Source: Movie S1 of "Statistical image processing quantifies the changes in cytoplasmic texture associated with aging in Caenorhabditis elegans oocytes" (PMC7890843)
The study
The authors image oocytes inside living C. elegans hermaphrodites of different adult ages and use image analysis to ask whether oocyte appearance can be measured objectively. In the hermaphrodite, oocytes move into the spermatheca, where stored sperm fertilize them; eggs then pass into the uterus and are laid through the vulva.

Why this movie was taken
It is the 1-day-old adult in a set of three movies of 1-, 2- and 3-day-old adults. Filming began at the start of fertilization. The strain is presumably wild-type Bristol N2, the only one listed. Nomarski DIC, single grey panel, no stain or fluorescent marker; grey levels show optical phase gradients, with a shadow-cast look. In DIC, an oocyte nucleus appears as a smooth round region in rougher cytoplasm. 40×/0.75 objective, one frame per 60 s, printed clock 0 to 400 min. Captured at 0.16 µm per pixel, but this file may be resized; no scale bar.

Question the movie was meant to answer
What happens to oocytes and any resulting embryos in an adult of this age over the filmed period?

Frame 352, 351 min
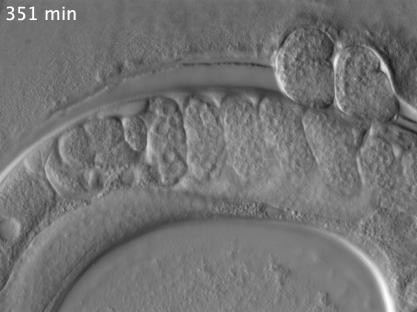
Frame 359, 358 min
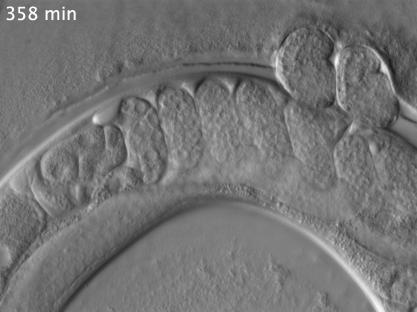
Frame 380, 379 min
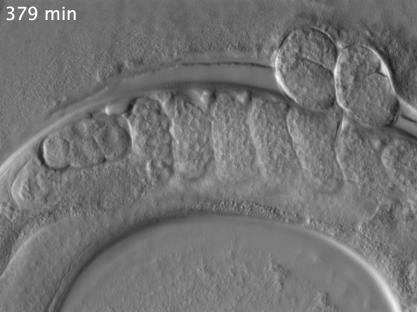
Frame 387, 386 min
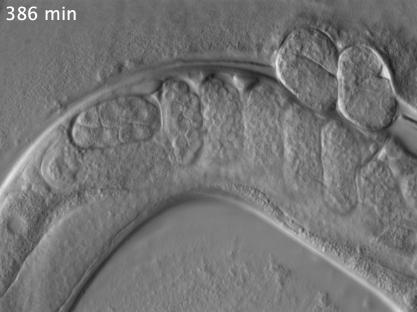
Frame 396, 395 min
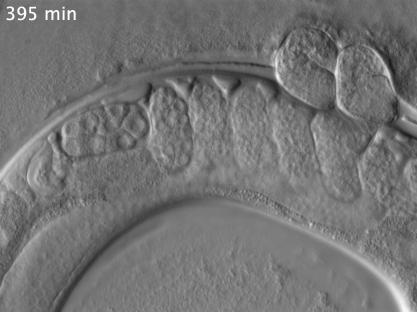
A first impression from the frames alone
A retained embryo shows no body fold when its near-age laid sibling already does. The first-laid egg had two cells by 13 min. The zygote already in the uterus at the start cleaved at 31-32 min, so it is only about 20-30 min younger. The first-laid egg has a clear side notch by 351 min and an internal cleft by 376-379 min. A sibling on the same clock should be notched by about 375-380 min and probably clefted by 400 min. In the last frames the retained embryo still looks evenly granular, with no notch or cleft in this plane. One reading is that crowding or poor oxygen in a packed uterus slows later development, although first-cleavage timing stays normal. The opposite face may simply be out of focus, so this is a lead only.

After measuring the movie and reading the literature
Retained worm embryo shows no visible fold
In one filmed worm, the one retained embryo old enough to compare showed no visible body fold at an age when both laid siblings were already folding, but a single flat view cannot tell whether it was really late or only turned so that the fold was hidden.

The test that would decide this, a through-focus view of the retained embryo or another hour of film, does not exist. The report therefore confirms a missing fold in one plane and leaves its cause open.

In this Day 1 worm two eggs are laid onto the slide and the rest stay in the uterus. Both laid embryos fold (2 of 2). The one retained embryo old enough to compare does not visibly fold (0 of 1).

The lineages mostly hold, with one correction. The first-laid egg came from the other gonad arm, cleaved at 12-13 min and was laid at 28 min. The second-laid egg was already four-celled at the start, about 35 min older by its later divisions, and left at 86 min. Image patches persisting across that laying show that the right-hand outer egg is the first-laid one. The long cleft at 376-379 min, credited to the first-laid egg, is therefore in the older, second-laid egg. The first-laid egg notches from about 332 min and forms a shorter cleft later. The retained embryo cleaved at 31-32 min and can be followed beside the vulva to the end.

Counted from first cleavage, the laid eggs show a notch at about 320 and 340-345 min. The retained embryo should have notched by clock 352-374. At the last frame it is 368 min old, with no notch or cleft in the frames examined from 352 on. Its sharpness is close to that of the laid eggs.

Is it late, or turned away? Its rotation is unknown, and the two laid eggs already disagree by 20-25 min on this clock. First division intervals stay near 15-17 min in 5 of 5 embryos across the film, and the next round is similar in one laid and three retained embryos. These are early stages only. Three results point the other way: the retained embryo lacks the internal streaks both laid eggs show, its texture is coarser than the older laid egg's in 7 of 7 age bins (though split 4 to 4 against the other), and apparent notch age rises with time spent in the uterus across the three embryos. I put real slowing at about 22%. Oxygen and crowding were not tested.

Movies S2 and S3 cannot test it. The source paper does not stage these embryos in the passages read. The nearest paper, PMC10987095, says development is independent of retention, which argues against strong slowing but would not show a lag of tens of minutes.

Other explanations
1. Real slowing of development in utero (crowding, oxygen or compression; cause untested), about 22%. For: no fold by 368 min; coarser texture than E4; and apparent notch age rises with time in utero after cleavage (R about 16 min, notch at 320; E4 about 108 min, notch at 340-345; Z 368 min, none by 368). Against: 3 embryos, 1 worm, 1 plane, E4's cleavage inferred, early cycles unslowed where timed, and a published statement that development runs independently of laying.
2. Ordinary embryo-to-embryo variation, about 16%. For: at the end Z is only about 24-48 min past its due time, and the 2 laid eggs already differ by 20-25 min. Against: wild-type timing is stereotyped (established knowledge).
3. Packing hides or hinders the fold without delay, about 3%; not tested.
4. Misassigned lineage of Z, about 1%: Z was followed f33-f401. The first reader's mix-up of the two laid eggs does not remove the contrast, because both fold.

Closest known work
Nearest: PMC10987095 (opened), C. elegans egg-retention variation. It states that embryonic development takes about 15 h 'and occurs independently of whether eggs are laid or retained in the uterus'; strongly retaining strains lay eggs that hatch about 2-5 h earlier. Same: staging of retained embryos. Differs: population level, and in the passages read no siblings timed from first cleavage, so a lag of tens of minutes would not be seen. What is left as new is one unreplicated embryo comparison, not an established effect.
PMC13649564 (opened): 3D imaging scores embryos in utero as before or after twofold; no laid siblings.
PMC1343549 (abstract only): anoxia arrests embryonic cell cycles; here cycles do not arrest.
PMC4462753 (opened for keywords; no match for delay): embryonic hypoxia response, not timing in utero.

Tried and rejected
Texture spatial frequency as an orientation-free age clock: undecided, because the laid pair disagree in most bins; its direction against E4 would favour delay. Blur as the whole cause: unlikely in plane. Swap of the two laid eggs: rejected by patch persistence. Movie S2 as a replicate: embryos leave the field or only the tip is seen. Early division timing as a laid-versus-retained test: only 1 laid embryo (R) can be compared, in one division round.

